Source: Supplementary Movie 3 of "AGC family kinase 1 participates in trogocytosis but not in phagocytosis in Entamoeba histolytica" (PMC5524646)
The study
The authors look for proteins that act in the different kinds of uptake by the parasite E. histolytica: pinocytosis, phagocytosis of red blood cells or dead cells, and trogocytosis (ingesting fragments of live cells). They focus on two related kinases, EhAGCK1 and EhAGCK2, using gene silencing, uptake assays and live imaging of GFP-tagged proteins.

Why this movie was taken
It is part of the live imaging of each kinase while trophozoites are fed human red blood cells. The trophozoites constitutively express full-length EhAGCK2 tagged with GFP at its N terminus (green). The red blood cells are labelled (red; the dye is not stated). Single panel, green and red overlaid, confocal microscope, 63x oil objective, 35 °C. The printed clock runs from 0.00 to 1.81 s over 10 frames, about 0.2 s apart. The scale bar is not labelled in the movie; it is probably 10 µm, as in the matching figure.

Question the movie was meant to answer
Where is GFP-EhAGCK2 in the trophozoite during its encounter with red blood cells, and does its distribution change over time?

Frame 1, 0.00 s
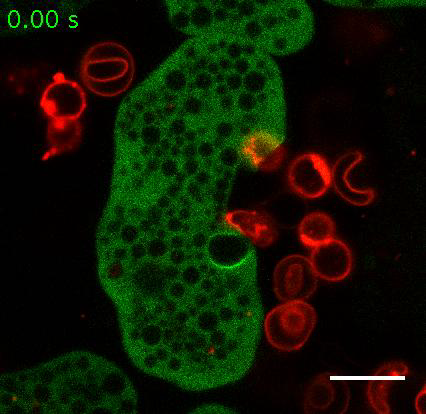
Entamoeba histolytica trophozoites feed on host cells by swallowing them whole or biting off pieces, and they also drink fluid by pinocytosis. In this parasite, surface lectins such as the Gal/GalNAc lectin bind the prey, and phosphoinositide signalling and actin then shape the membrane into a cup or a narrow tunnel that closes into a vacuole. EhAGCK2 has a lipid-binding PH domain that interacts with PtdIns(3,4,5)P3 [PMC11642994], a lipid found on this parasite's phagocytic cups [PMC6563779], so the GFP fusion should show whether the kinase gathers at sites of uptake.

Here a large trophozoite is already engaged with erythrocytes along one concave flank. One red cell is partly overlapped by amoeba cytoplasm, but the plane only grazes its cap, so a cup around it would not yet show in section. Another is deformed, its bright, tapered end pressed against the amoeba, which suggests pulling or nibbling, though a single optical plane cannot show whether a piece is being taken. Small red-labelled specks deeper inside probably come from earlier meals.

Most EhAGCK2 is spread through the cytosol and excluded from the many vacuoles. The exception is a vacuole about 5–6 µm wide beside the deformed red cell, where the kinase lines the membrane. The coat is strongest on the side away from that red cell and weak toward the cell interior. It breaks off over a stretch of about 1 µm where the lumen meets the cell surface, so this may be a cup that is still open or only just closing. Its lumen lacks red label, which fits fluid uptake, although an unlabelled meal is also possible. Neither red cell contact shows comparable enrichment in this plane.

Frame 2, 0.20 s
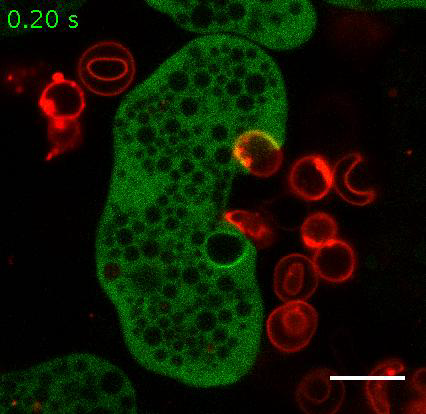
The amoeba now shows a phagocytic cup in clear cross-section: its cytoplasm wraps the inner half or more of the upper erythrocyte while the outer side still bulges into the medium. The red cell's own outline has widened from about 4 to 5.5 µm, so much of this change is the cup coming into the focal plane rather than growing that far in one step.

EhAGCK2 lines the enclosed edge well above the adjacent cytosol, most strongly near the cup's outer lip, and is absent from the bare edge. Contact with this red cell is therefore accompanied by recruitment, which the grazing view could not show. The red cell label cannot account for the line, because the same label on the bare side gives almost no kinase signal. Lipid-dependent recruitment to the cup is a likely cause.

The unlabelled vacuole keeps its EhAGCK2 coat, and the break toward the surface has filled with a thin, coated rim. This looks like a fluid-filled cup sealing, although a small change of plane could also close the gap. The tapered red cell remains attached, without a clear kinase accumulation at its tip.

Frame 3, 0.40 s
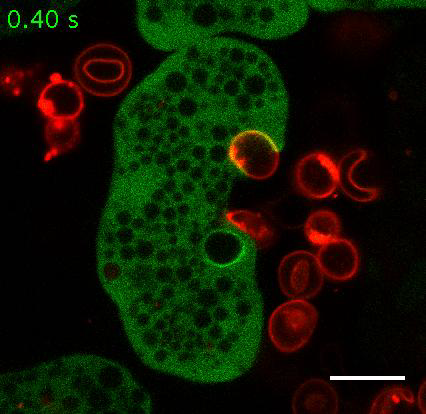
The partly enclosed erythrocyte is held in its cup without closure: its outer face is still bare while amoeba cytoplasm wraps the inner side. EhAGCK2 now traces this contact as a thinner, more continuous line from the base to the outer lip and stops where the wrapping stops, which strengthens the case for recruitment to the cup membrane. The line is strongest at the outer lip. The tapered erythrocyte keeps its shape and attachment, with no clear kinase build-up at its tip.

The unlabelled vacuole is now fully surrounded by cytoplasm, and the kinase continues across its former break. The brightest arc runs along its lower and surface-facing sides, while the side toward the cell interior has faded almost to the level of uncoated vacuoles. This uneven coat fits a compartment that has just sealed on its surface-facing side and is losing kinase first from its inner side.

Small vacuoles rearrange and neighbouring amoebae push their edges forward by about 2 µm, indicating active cytoplasmic flow and crawling. That is implausibly fast for 0.2 s, since control trophozoites elsewhere crawl at about 0.3 µm per second [PMC9122207]. The printed unit is therefore doubtful; steps of 0.2 min would give a normal speed.

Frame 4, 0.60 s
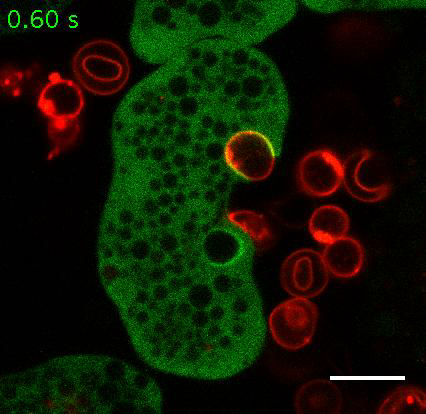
The amoeba advances its cup around the upper erythrocyte from both sides. The outer lip reaches roughly 0.6 µm and the lower lip about 1 µm further along the red cell, shrinking the bare arc from nearly 6 to just over 4 µm, while the red cell is drawn about 0.5 µm inward. The red cell's outline is now about as wide as it was in the previous step, so a change of plane explains little of this, and it is probably cup extension.

EhAGCK2 lines the newly wrapped membrane as well as the old, and still stops where the red cell is bare. It is strongest beside the outer lip, where the kinase line stands out from the cytosol. A signal tied to the advancing membrane, probably lipid- or actin-linked, would explain that boundary.

On the unlabelled vacuole, EhAGCK2 has become more lopsided: the lower side weakens and the surface-facing side stays bright and looks broader, while the interior side remains almost at cytosolic level. The kinase may be leaving as the vacuole matures, last where it sealed, although a slight tilt or focus shift could look similar. The tapered red cell remains attached without kinase build-up at its tip, and shows no sign of further ingestion.

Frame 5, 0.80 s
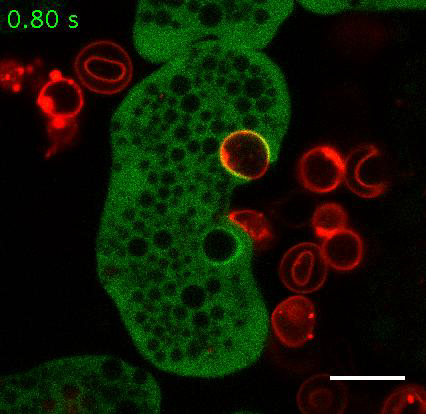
The amoeba continues to close its cup around the upper erythrocyte and draws it further inward. The red cell sits about 0.5 µm deeper, and the outer and lower lips each reach further round it, leaving under 3 µm of the edge facing the medium uncovered. The lips have advanced in the same direction across successive frames while the red cell kept its width, so this is steady cup progress rather than focus drift. Actin polymerisation at the rim probably drives it, but actin is not labelled here.

EhAGCK2 extends with the lips: its line now runs almost continuously around the wrapped membrane and ends near the bare face. It is strongest along the recently formed outer side and weaker at the cup base. The kinase is therefore probably recruited as new cup membrane forms, rather than only at first contact.

The unlabelled vacuole is slightly rounder, and its EhAGCK2 coat is weaker, especially underneath, with the surface-facing arc persisting. This fits gradual loss during maturation. The tapered red cell remains attached, with no visible kinase build-up at its tip.

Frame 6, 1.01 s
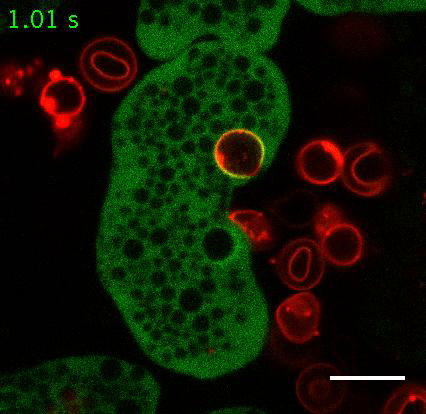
The amoeba has brought the upper erythrocyte close to full enclosure. The red cell sits about 0.8 µm deeper, and the outer lip has advanced down its far side, so only a short stretch of its surface, facing the concave flank, remains uncovered in this plane. Closure would need the cup margins to meet and the membrane to seal, which is not yet visible. EhAGCK2 keeps pace, forming a thin line around nearly all the wrapped membrane, with a gap at the bare stretch. The red cell has also become rounder, perhaps because the cup now grips it more evenly.

The unlabelled vacuole has lost most of its EhAGCK2 coat: the sharp surface-facing arc is now a faint haze, and the vacuole is perhaps slightly smaller. Because the cup line persists, overall bleaching cannot explain this. It supports kinase release during maturation, probably as membrane lipids change, although local focus could contribute. The tapered red cell remains attached and essentially unchanged, without kinase build-up.

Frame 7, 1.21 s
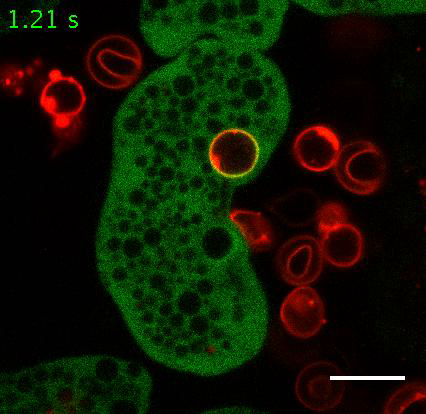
The amoeba has completed the cup around the upper erythrocyte in this plane. The last bare stretch is now covered, and a band of cytoplasm roughly 1.3 µm thick separates the red cell from the concave flank. The red cell has also moved about 0.8 µm deeper and is now nearly circular. This is probably a newly formed phagosome, although membrane fusion itself cannot be resolved and an opening above or below the plane remains possible.

EhAGCK2 has filled its earlier gap and now rings the whole compartment, strongest on the lower and outward-facing sides that closed last. The interior side, which was the cup base, carries a weaker but still visible line. The kinase therefore outlasts apparent closure, at least briefly, so it may act in sealing or early maturation as well as cup extension.

The unlabelled vacuole's EhAGCK2 falls closer to cytosolic level, supporting lasting coat loss. The tapered red cell remains attached, without kinase build-up. Closure this quick keeps the printed seconds doubtful.

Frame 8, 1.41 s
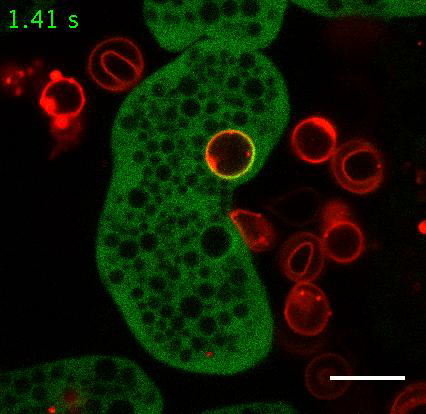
The amoeba keeps the swallowed erythrocyte in an apparently sealed phagosome, circular and unchanged in size, with unbroken cytoplasm between it and the medium. The phagosome shifts about 0.5 µm toward the cell interior, but the flank follows it, so the cytoplasm outside it thickens only from about 1.3 to 1.5 µm and active transport inward is not shown. No opening has reappeared, which strengthens the case for closure, although one plane cannot exclude a gap elsewhere.

EhAGCK2 still coats the whole phagosome but less evenly. The line strengthens on the outward-facing and lower sides, including the stretch that was covered last, while the interior side, formed first as the cup base, has continued to weaken. The coat therefore seems to follow the age of the membrane, with the newest part carrying most kinase. The unlabelled vacuole also kept its surface-facing coat longest, where its own break had filled. Local membrane lipids that form and decay with closure could explain this, but lipids are not labelled here.

A small bright spot on the enclosed red cell need not mean digestion, since uningested cells show similar spots. The unlabelled vacuole stays nearly uncoated, and the tapered red cell stays attached without kinase build-up.

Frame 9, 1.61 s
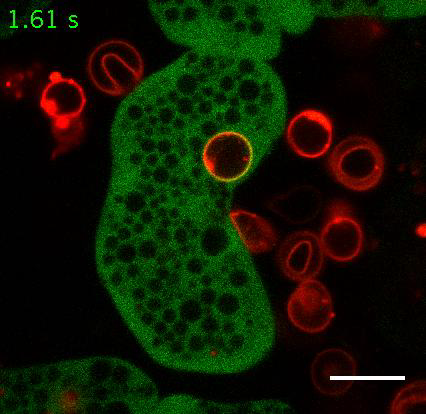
The amoeba keeps the swallowed erythrocyte in its phagosome, and the EhAGCK2 coat is now weakening. The loss falls on the outward-facing and lower sides, which held the strongest kinase line and give up roughly 40% of their excess over uncoated vacuoles in this step; the interior side, already the poorest, hardly changes. The coat has not gone: a line persists all round and is still clearest on the outer half. The unlabelled vacuole went through a similar loss, so EhAGCK2 probably binds transiently during formation and early sealing, then detaches as membrane lipids change. The red cell keeps its width and the cytosolic signal is steady, so focus or bleaching is unlikely to explain the fading.

The phagosome has moved toward the flank, and the cytoplasm between it and the medium has thinned from about 1.5 to 1 µm, so it is not being carried steadily inward. The red cell keeps its round outline, giving no sign of digestion.

Another erythrocyte now lies almost against the amoeba without local kinase enrichment, and the tapered one stays attached, also without build-up. Proximity or attachment alone evidently does not suffice here.

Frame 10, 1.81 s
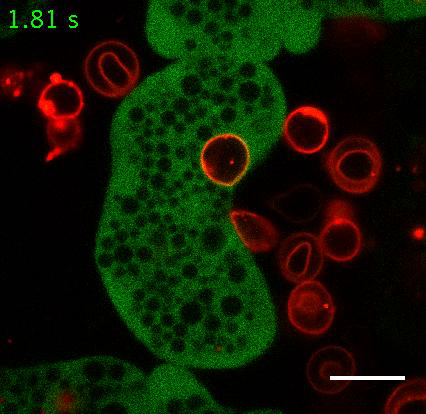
The amoeba retains the swallowed erythrocyte while EhAGCK2 continues to leave the phagosome. The outward-facing and lower sides again lose about half of their remaining excess, so the coat is now a faint, almost even ring, slightly stronger on the upper outer side. The interior side had weakened earlier and has changed little since. Release after apparent closure now has two steps behind it, and it cannot be bleaching because the cytosol keeps its brightness, though complete detachment is not seen.

The phagosome has lost its circular outline: its lower end forms a blunt corner toward the concave flank, and only about 0.5 µm of cytoplasm now separates it from the medium there. Cytoplasmic flow may be squeezing it, or membrane near the closure site may still be tethered; a remaining opening outside this plane is possible. The fading of the label patch and the central spot suggest rotation or a small focus change rather than digestion.

The neighbouring erythrocyte now appears to touch the amoeba without recruiting visible kinase, and the tapered one remains attached, also without build-up. The unlabelled vacuole blurs as it leaves the focal plane. EhAGCK2 therefore seems to mark active engulfment and early phagosomes transiently, rather than simple contact.

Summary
*E. histolytica* swallows erythrocytes by extending a cup of membrane around them and sealing it into a phagosome, probably driven by lipid signalling and actin, neither labelled here. When the movie starts, the trophozoite is already engaged with one red cell, which comes into focus by 0.40 s in an open cup lined by EhAGCK2 only where the membrane is wrapped. Both lips advance, shrinking the bare arc from about 6 µm at 0.40 s to 1.3 µm at 1.01 s, and the cup is apparently sealed at 1.21 s. The red cell is taken whole and keeps its diameter of about 6 µm. EhAGCK2 rings the new phagosome, is strongest on the last-closed side at 1.41 s, then fades through 1.61–1.81 s without fully leaving. An unlabelled vacuole, coated and with a break toward the surface at the start, closed by 0.40 s and had lost most of its coat by 1.01 s, so the kinase appears to join uptake membranes temporarily. A tapered red cell stays attached but is not ingested. Such progress and crawling in under two seconds is implausibly fast; the clock may really read minutes, which would fit the crawling speed [PMC9122207] and the roughly 3 min reported for red cell uptake elsewhere [PMC3531509].

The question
GFP-EhAGCK2 is mostly cytosolic, but it concentrates on the phagocytic cup, spreads with the advancing lips (0.20–1.01 s), surrounds the apparently closed phagosome (1.21–1.41 s) and weakens afterwards (1.61–1.81 s). Its distribution therefore does change. This fits the reported binding of its PH domain to PtdIns(3,4,5)P3 and its transient presence at uptake sites [PMC11642994], although this movie does not test the cause. The kinase line is not the red cell label showing through, since bare labelled membrane gives almost no kinase signal, and the companion EhAGCK1 movie shows no such line around a red cell being taken up. The movie answers where the kinase goes clearly, but when it arrives and leaves only partly: first contact was missed, complete release is not shown, and only one ingestion of a red cell is seen in one plane. Attached or touching red cells show no visible enrichment, so contact alone seems insufficient here; with killed CHO cells, another movie of the study shows the kinase also along membrane not yet wrapped around prey.

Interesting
1. The unlabelled vacuole is open or nearly open to the surface at 0.00 s, closes by 0.40 s, rounds up and loses its EhAGCK2 coat by about 1.01 s, repeating the sequence seen around the red cell. It may be a macropinosome. Confidence is moderate for closure and coat loss; its volume changes little over that time, and later shrinkage is probably focus. Fluorescent dextran with z-stacks would test its origin and volume.

2. On both compartments the coat is weakest on the interior side and strongest where the membrane closed last. On the phagosome the old cup base weakens while the new closure side gains kinase until 1.41 s; the closure side then fades too, leaving an almost even ring. Kinase level may follow membrane age, through lipids that form and decay. Confidence is moderate for the pattern, low for the cause. Fast volumetric imaging with phosphoinositide reporters, and a lipid-binding mutant of the kinase, would test it.

3. The tapered red cell stays anchored by its tip throughout without kinase build-up or visible ingestion. It could be stalled uptake or adhesion that has not triggered signalling. Confidence is high for attachment, low for cause; a thin tunnel may lie out of plane. Longer three-dimensional imaging with actin and Gal/GalNAc lectin markers, plus galactose to block binding, would distinguish these.

